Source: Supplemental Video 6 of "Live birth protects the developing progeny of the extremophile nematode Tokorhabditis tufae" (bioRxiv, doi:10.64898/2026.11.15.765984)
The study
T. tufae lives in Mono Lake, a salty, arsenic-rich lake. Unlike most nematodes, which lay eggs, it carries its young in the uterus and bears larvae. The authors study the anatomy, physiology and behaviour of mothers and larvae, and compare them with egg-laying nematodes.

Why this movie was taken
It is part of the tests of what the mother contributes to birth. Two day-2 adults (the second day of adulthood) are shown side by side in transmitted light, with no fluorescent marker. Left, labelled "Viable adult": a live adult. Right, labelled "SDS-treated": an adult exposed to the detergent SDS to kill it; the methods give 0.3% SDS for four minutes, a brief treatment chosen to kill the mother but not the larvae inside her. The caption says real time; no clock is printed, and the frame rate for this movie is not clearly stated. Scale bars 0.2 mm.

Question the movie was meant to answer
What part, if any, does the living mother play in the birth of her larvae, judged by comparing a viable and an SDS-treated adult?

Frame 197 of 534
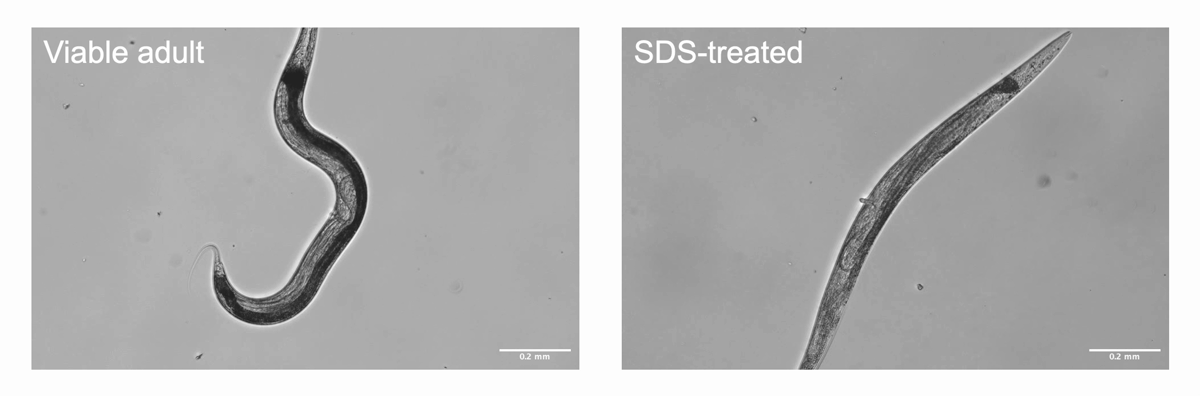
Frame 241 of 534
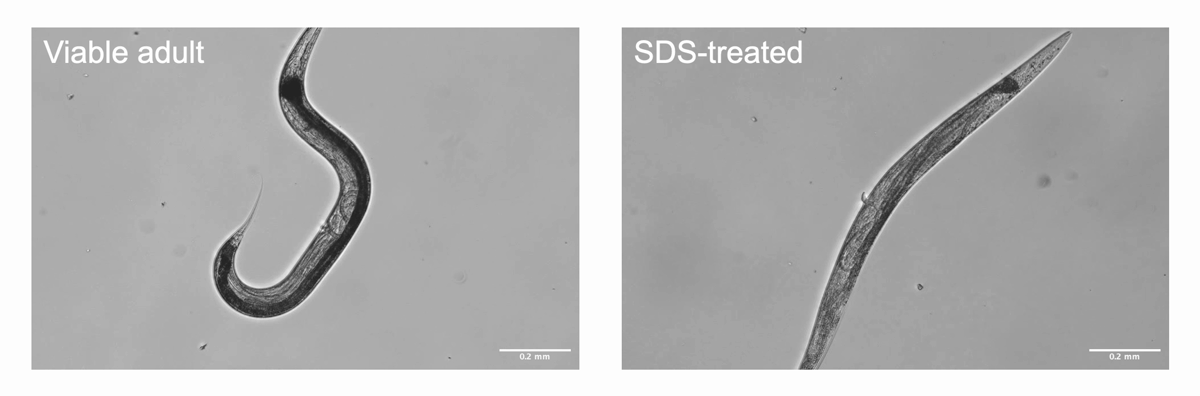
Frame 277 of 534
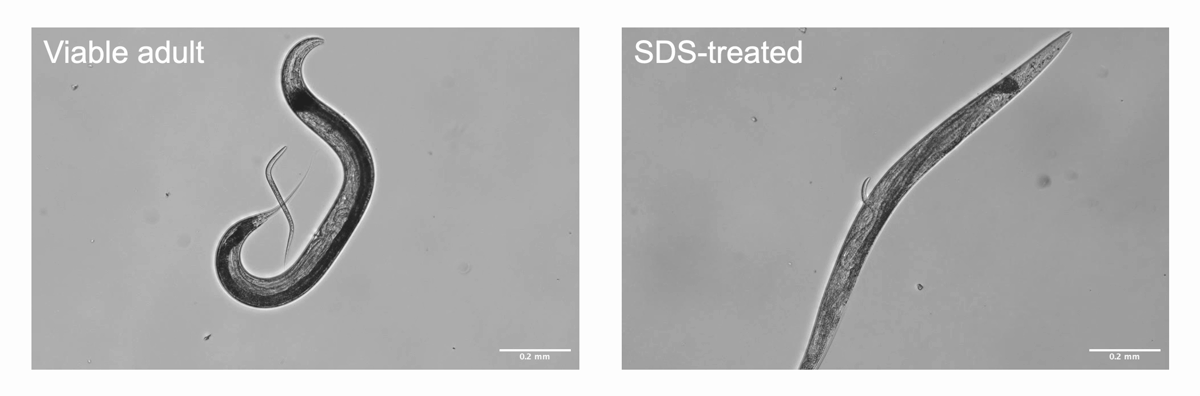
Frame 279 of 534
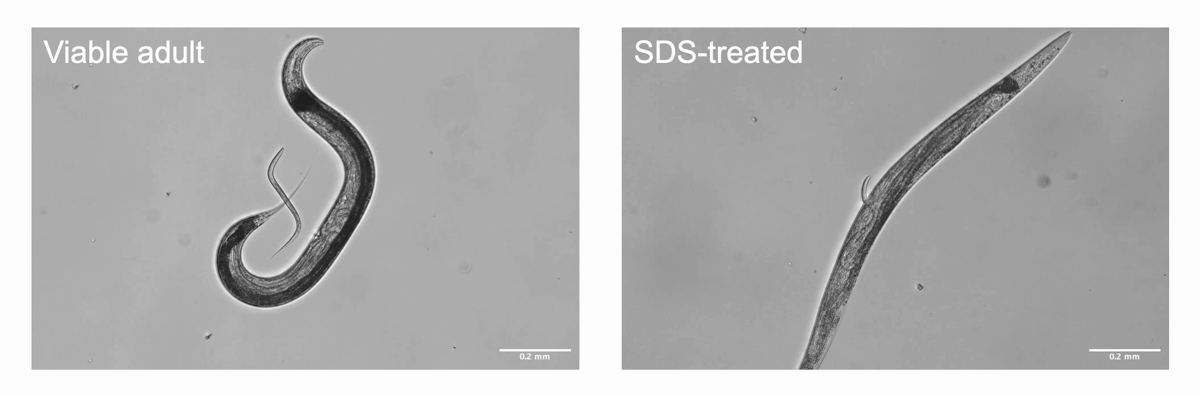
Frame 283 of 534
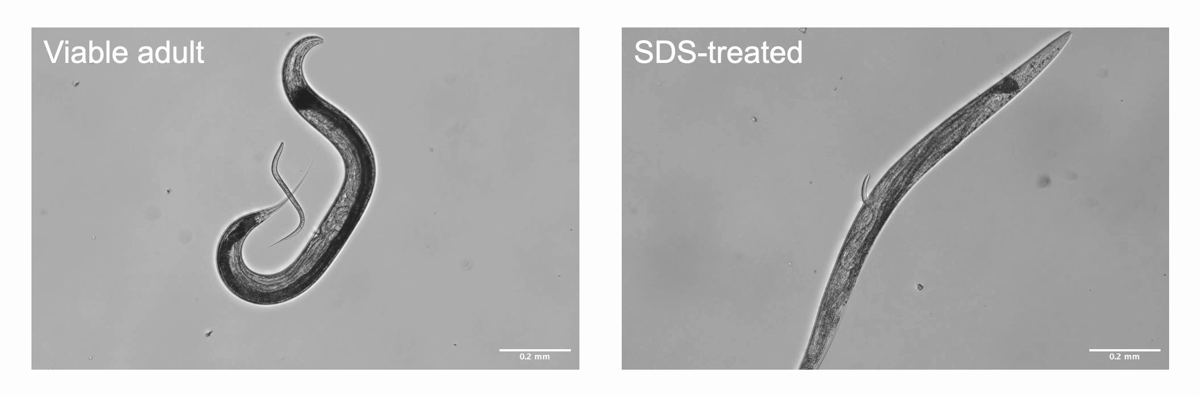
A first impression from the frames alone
The larva leaves the living mother far faster than either larva crawls afterwards, so its exit looks like expulsion rather than crawling. Seen: at frame 273 only a short, straight, blunt peg stands out of the slit. By frame 277 the whole larva, about 0.35 mm long, is free; the passage takes about six frames. Once free, this larva shifts only about 0.05 mm over the next ~70 frames, and the larva of the SDS-treated mother crawls about 0.2 mm in under 70 frames. Exit is therefore more than ten times faster per frame than crawling in the same recording. Inference: a push from behind (uterine or body-cavity pressure, or a sphincter suddenly releasing a compressed brood) or stored elastic energy in a folded larva explains this better than ordinary crawling. The mother may then supply pressure or timing even though no vulval twitch is seen. A rapid larval thrash is still possible, and dropped frames could exaggerate the speed.

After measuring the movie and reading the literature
Larvae burst from living mothers; cause untested
In four of four filmed births from normal living mothers the larva left in about 0.1 to 0.15 seconds, faster than any sustained crawling measured afterwards, while in the only filmed birth from a detergent-killed mother it took 4 seconds or more at crawling speed; what supplies the force, mother or larva, was not tested.

The cause is untested: no film here measures pressure or blocks the mother or the larva alone, and only one killed mother is shown. What can be said is about speed.

In four of four wild-type births the larva leaves its living mother abruptly. In this movie a peg shows at frames 272-273 and the larva is free at 277. Nearly half the file frames are repeats, but Supplemental Video 1 is the same birth in consecutive images, and Figure 1A prints a clock on it: half out at 0.2 s. Exit takes about 0.15 s, some 2.4 mm/s. Video 3, with its own clock, gives about 0.11 s for the trunk. Videos 2 and 5 are similar. This larva then creeps at about 0.02 mm/s. The fastest sustained crawling I measured, in Video 5, was 0.18-0.27 mm/s on an assumed clock, so exit is about eight to ten times faster than that.

The SDS-killed mother differs. Her larva shows a peg by frame 182 and is measured lengthening from 11 to 342 um over 140 file frames, about 4 s, with bends along the exposed part. It leaves at 0.08 mm/s and then crawls at about 0.10. This is one birth, and SDS may have stiffened the vulva.

Several measurements count against a maternal push. Maternal width stays within about a pixel during exit and shows no dip in Video 1, so a squeeze is disfavoured; standing pressure is not excluded. Once its tail is free, the larva in Video 3 swings its head at comparable speed unaided. It had stalled for about 0.1 s with its tail caught. The larva is S-shaped in utero (Fig. 5) and its inner loop vanishes as it emerges, so straightening could drive it. The single Unc birth is mixed: slow for the first third, despite a living though mutant mother, then the rest in eight file frames.

I put maternal stored force at 45% and larval straightening at 40%.

The paper shows the rapid birth (Fig. 1A), vulval opening under 0.1 s (Fig. 4C), and fewer births per hour after SDS (Supp. Fig. 8). I found no exit speed or living-versus-dead exit duration. The nearest paper opened, PMC12633729, proposes a pressure gradient for C. elegans egg laying, yet expulsion time was unchanged when vulval muscle was driven directly.

Decisive test: film many births at 120 frames per second from living, punctured, muscle-blocked and SDS-killed mothers, and living mothers carrying immobilised larvae.

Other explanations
1. Larva uncoils or thrashes, actively or elastically: about 40% as main driver. For: S-shaped and moving just before birth (Fig. 5B-C); inner loop disappears as the outer part lengthens; fast head swing after release; Unc larva slow at first. Against: the active SDS larva does not do this; the Unc larva still ends fast.
2. SDS stiffens the vulva or weakens the larva, making the dead-mother birth slow: about 40% as a main cause of that slowness. It does not explain the fast normal exit. For: rigid posture is a criterion of death, n=1. Against: the SDS larva crawls faster than the viable panel's larva.
3. Maternal contraction pulse: about 7% (no width change).
4. Playback or missing frames: about 1%; SV1, SV3's clock and Fig. 1A's clock agree.
5. Ordinary crawling in living mothers: about 4%; likely correct for the SDS birth.
Items 2 and 4 are separate questions, so the figures do not sum to 100%.

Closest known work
Nearest: PMC12633729 (opened by keyword), C. elegans: a high-inside hydrostatic gradient is proposed to be required for egg laying, with egg expulsion timed. Same: stored maternal pressure helping release. Different: passive eggs, muscle-opened vulva; and expulsion time was unchanged by hyperosmotic treatment when vulval muscle was driven directly, which counts against pressure setting exit speed. PMC8363662 (opened by keyword): T. tufae obligate vivipary and vaginal morphology; no exit dynamics in the passages returned. PMC10325857: listing only. Two searches only. Left as new: exit speed against crawling, and slow exit in one killed mother.

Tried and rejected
Playback artefact: rejected. Maternal squeeze: not seen. 'Six frames': really four images. My earlier 'twenty times faster than crawling': narrowed to about 8-10 times the fastest sustained crawling after tracking SV5, most of whose early track failed. SDS mask start at frame 220: too late, peg visible at 182. Apparent >5 mm/s final acceleration in SV3: insecure, tip passes the mother's head. Automatic scale bar in SV3 and SV5 failed. SV4 not opened (dissected larvae).

